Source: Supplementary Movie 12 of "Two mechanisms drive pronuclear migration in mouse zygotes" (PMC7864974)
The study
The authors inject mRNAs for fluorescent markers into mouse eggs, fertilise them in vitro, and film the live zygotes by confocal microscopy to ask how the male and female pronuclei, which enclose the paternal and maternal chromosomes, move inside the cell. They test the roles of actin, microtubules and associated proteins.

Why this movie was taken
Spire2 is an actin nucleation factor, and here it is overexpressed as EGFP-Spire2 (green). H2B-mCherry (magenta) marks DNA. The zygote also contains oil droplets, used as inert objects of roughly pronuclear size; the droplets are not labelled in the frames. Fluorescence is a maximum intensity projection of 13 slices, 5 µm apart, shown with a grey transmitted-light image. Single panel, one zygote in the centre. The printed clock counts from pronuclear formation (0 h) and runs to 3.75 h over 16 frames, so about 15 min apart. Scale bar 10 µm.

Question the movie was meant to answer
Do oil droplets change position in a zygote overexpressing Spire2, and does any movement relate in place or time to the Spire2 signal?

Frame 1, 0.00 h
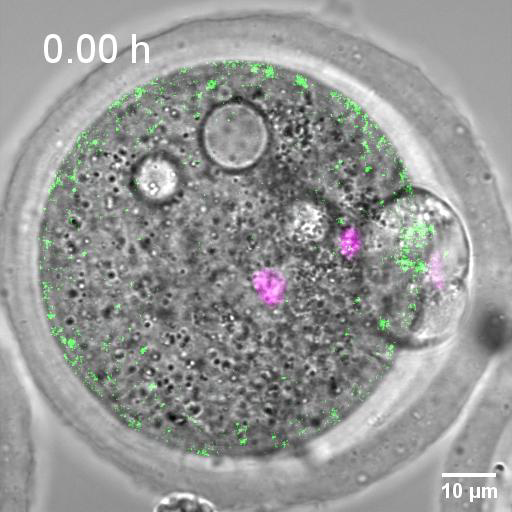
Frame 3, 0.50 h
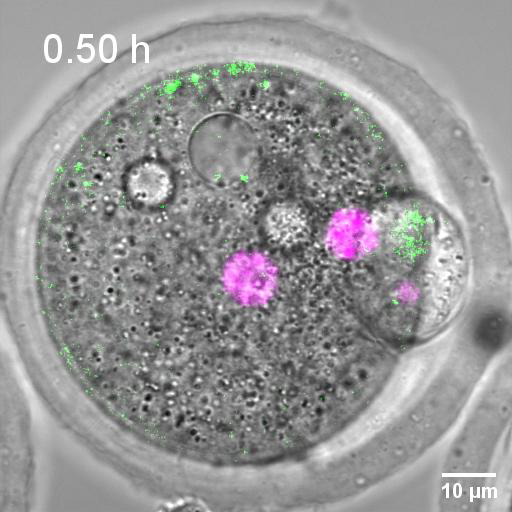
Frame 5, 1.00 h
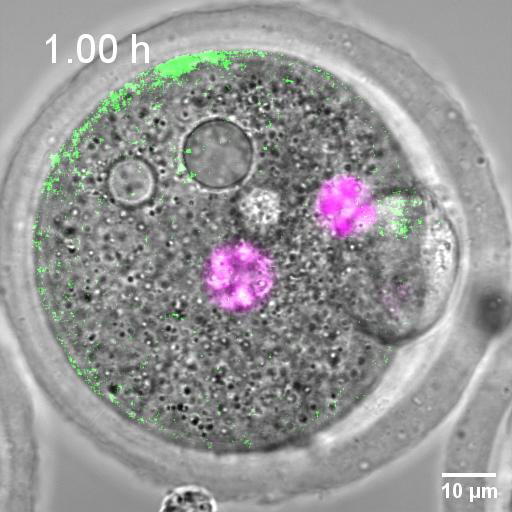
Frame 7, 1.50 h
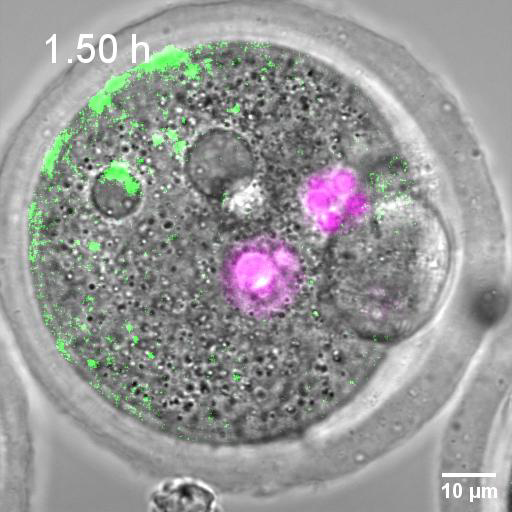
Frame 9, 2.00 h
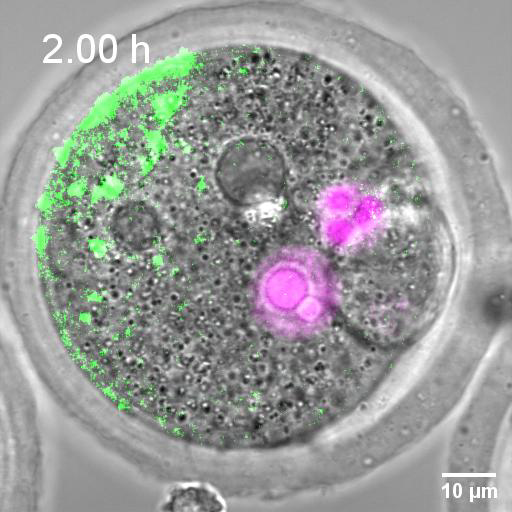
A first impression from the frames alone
EGFP-Spire2 switches poles: it leaves the polar-body side and most of the cortex while one distant cortical domain takes over. Seen: at 0–0.5 h Spire2 lies in scattered patches all round the cortex, with a conspicuous patch over the polar-body region. The general cortical signal thins by 0.5 h and the polar-body patch fades between about 1 and 2 h. Over the same period a single domain forms on the other side (band by 0.75 h, dense by 2–3 h). Known: Spire2 is an actin nucleator found on Rab11a vesicles in mouse oocytes. Inference: one winning site with loss elsewhere suggests self-reinforcing recruitment or coarsening of vesicle clusters, or inhibition at the old meiotic pole, rather than uniform overexpression. The site may have been chosen by the droplets or injection scar, or by opposition to the polar body.

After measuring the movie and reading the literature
Spire2 fades at the division scar, builds elsewhere
In one fertilised mouse egg the actin-building protein Spire2 fades beside the newly formed polar body while a much larger patch grows elsewhere on the surface, but nothing measured here shows that the two changes are linked or that the protein switches poles.

What cannot be tested comes first: this zygote has no furrow, Rab11a or F-actin channel, no raw stack and no record of the injection site, and Supplementary Fig. 5c was not available. Mechanism is therefore inference.

In this one egg, a Spire2 patch beside the polar body fades from about 1,460 to 4 display pixels over 2 h, and the fall survives changes of threshold and of region placement. The far cortex empties within half an hour, and a large upper-left domain then grows from 680 to about 9,000 pixels. The first reader saw real events.

The pole-switch reading is not supported. The fading patch sits between the polar-body nucleus and the neighbouring pronucleus, where the source paper's Fig. 6g shows Spire2 and its text places Spire2 in the cytokinetic furrow. Spire proteins also mark the oocyte cleavage furrow (PMC3128265). I infer a furrow pool that fades after division; Fig. 6g stops at 18 min, so its decay is not shown there, and part of the early fall is cell-wide.

Loss and gain are not shown to be linked. The future domain also shrinks at first, total displayed signal halves and then rises more than tenfold by 3 h, and the lower-left cortex grows too. The polar-body sector itself brightens again late in the movie. Clipped display values cannot prove mass balance either way.

Of two other high-dose movies, none repeats loss at the polar body with gain away from it. In Movie 11 old patches fade before a new domain forms, and that domain ends beside a polar body, though cell rotation may contribute. In Movie 10 nine clusters fall to one to three as one mass forms, which later dissolves completely. One cluster becomes dominant in 3 of 3 zygotes, but cluster number does not fall steadily in Movies 11 or 12, so coarsening is supported in only 1 of 3.

The authors already report ectopic Spire2 patches, citing this movie, and new enrichment events in Movie 11. Nine literature searches' worth of titles would not settle novelty; the seven I ran found no paper on competing Spire2 domains. What is left as new is small: a fading furrow-side patch in one egg, and an untested idea of competition between patches. Integrated, unclipped intensity by angle in many eggs, with a furrow marker, would decide. I score it low.

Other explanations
1. Linked redistribution or coarsening of one pool as the cause of the PB loss (about 20%). For: cell-wide thinning before the domain rises; Movie 10 clusters go from 9 to 1-3 (frames 5-17) while cluster signal rises, consistent with merging; in Movie 11 cluster area falls 3008 to 1720 px (frames 11-13) before a new domain reaches 5701 px with a 0.99 share (frame 17). Against: totals are not conserved, cluster counts in Movie 12 rebound, a second region grows, Movie 11 keeps 14-28 clusters with no net merging for 2.5 h, and Movie 10's cluster dissolves to zero by frame 20. 
2. Inhibition at the meiotic pole or site chosen opposite the PB (about 3%). Against: 0 of 2 sister movies agree; Movie 11's domain ends beside a polar body. 
3. Droplets or injection scar choose the site: untestable here; the injection site is not recorded. 
4. Old male-cone site: not excluded, but the larger, presumed male pronucleus is already central at 0 h and moves slightly towards the domain side until 1 h. In Movie 10 the merged cluster lies to one side of the cone site. 
5. Roll, defocus or display clipping producing the PB loss (about 7%): projection, thresholds and shifted ROIs argue against.

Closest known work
PMC7864974 (opened) is nearest: same movie, ectopic patches, new enrichment events, furrow Spire2, ring-to-spot contraction. What is left: the fading of the PB-side patch in 1 zygote, and growth of one dominant cluster in 3 of 3 zygotes, neither stated in the passages I read. PMC3128265 (opened): Spire1/2 enriched in the cleavage furrow of oocyte polar body formation; same furrow place, but oocytes and no distant domain. PMC5021521 (keyword passages only): Spir-2 binds the MyoV tail and can form a complex with Rab11; no zygote or cortical domain. PMC8404465 (search abstract only, not opened): RanGTP and F-actin keep sperm fusion away from maternal chromosomes; Spire2 not mentioned in the opening seen.

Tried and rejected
Masked registration: invalid, mask edges forced zero shift; replaced by boxes with a known-shift control. ROI-shift test: PB loss survives, domain size is ROI-sensitive. Coarsening test by cluster number: positive in Movie 10, not in Movies 11 and 12. Bleaching, threshold and defocus as sole causes: not supported. PB-opposition rule: failed in 0 of 2 sister movies. The kymograph picture failed to draw though its numbers printed; the automatic scale-bar read printed nothing, so um values are approximate.

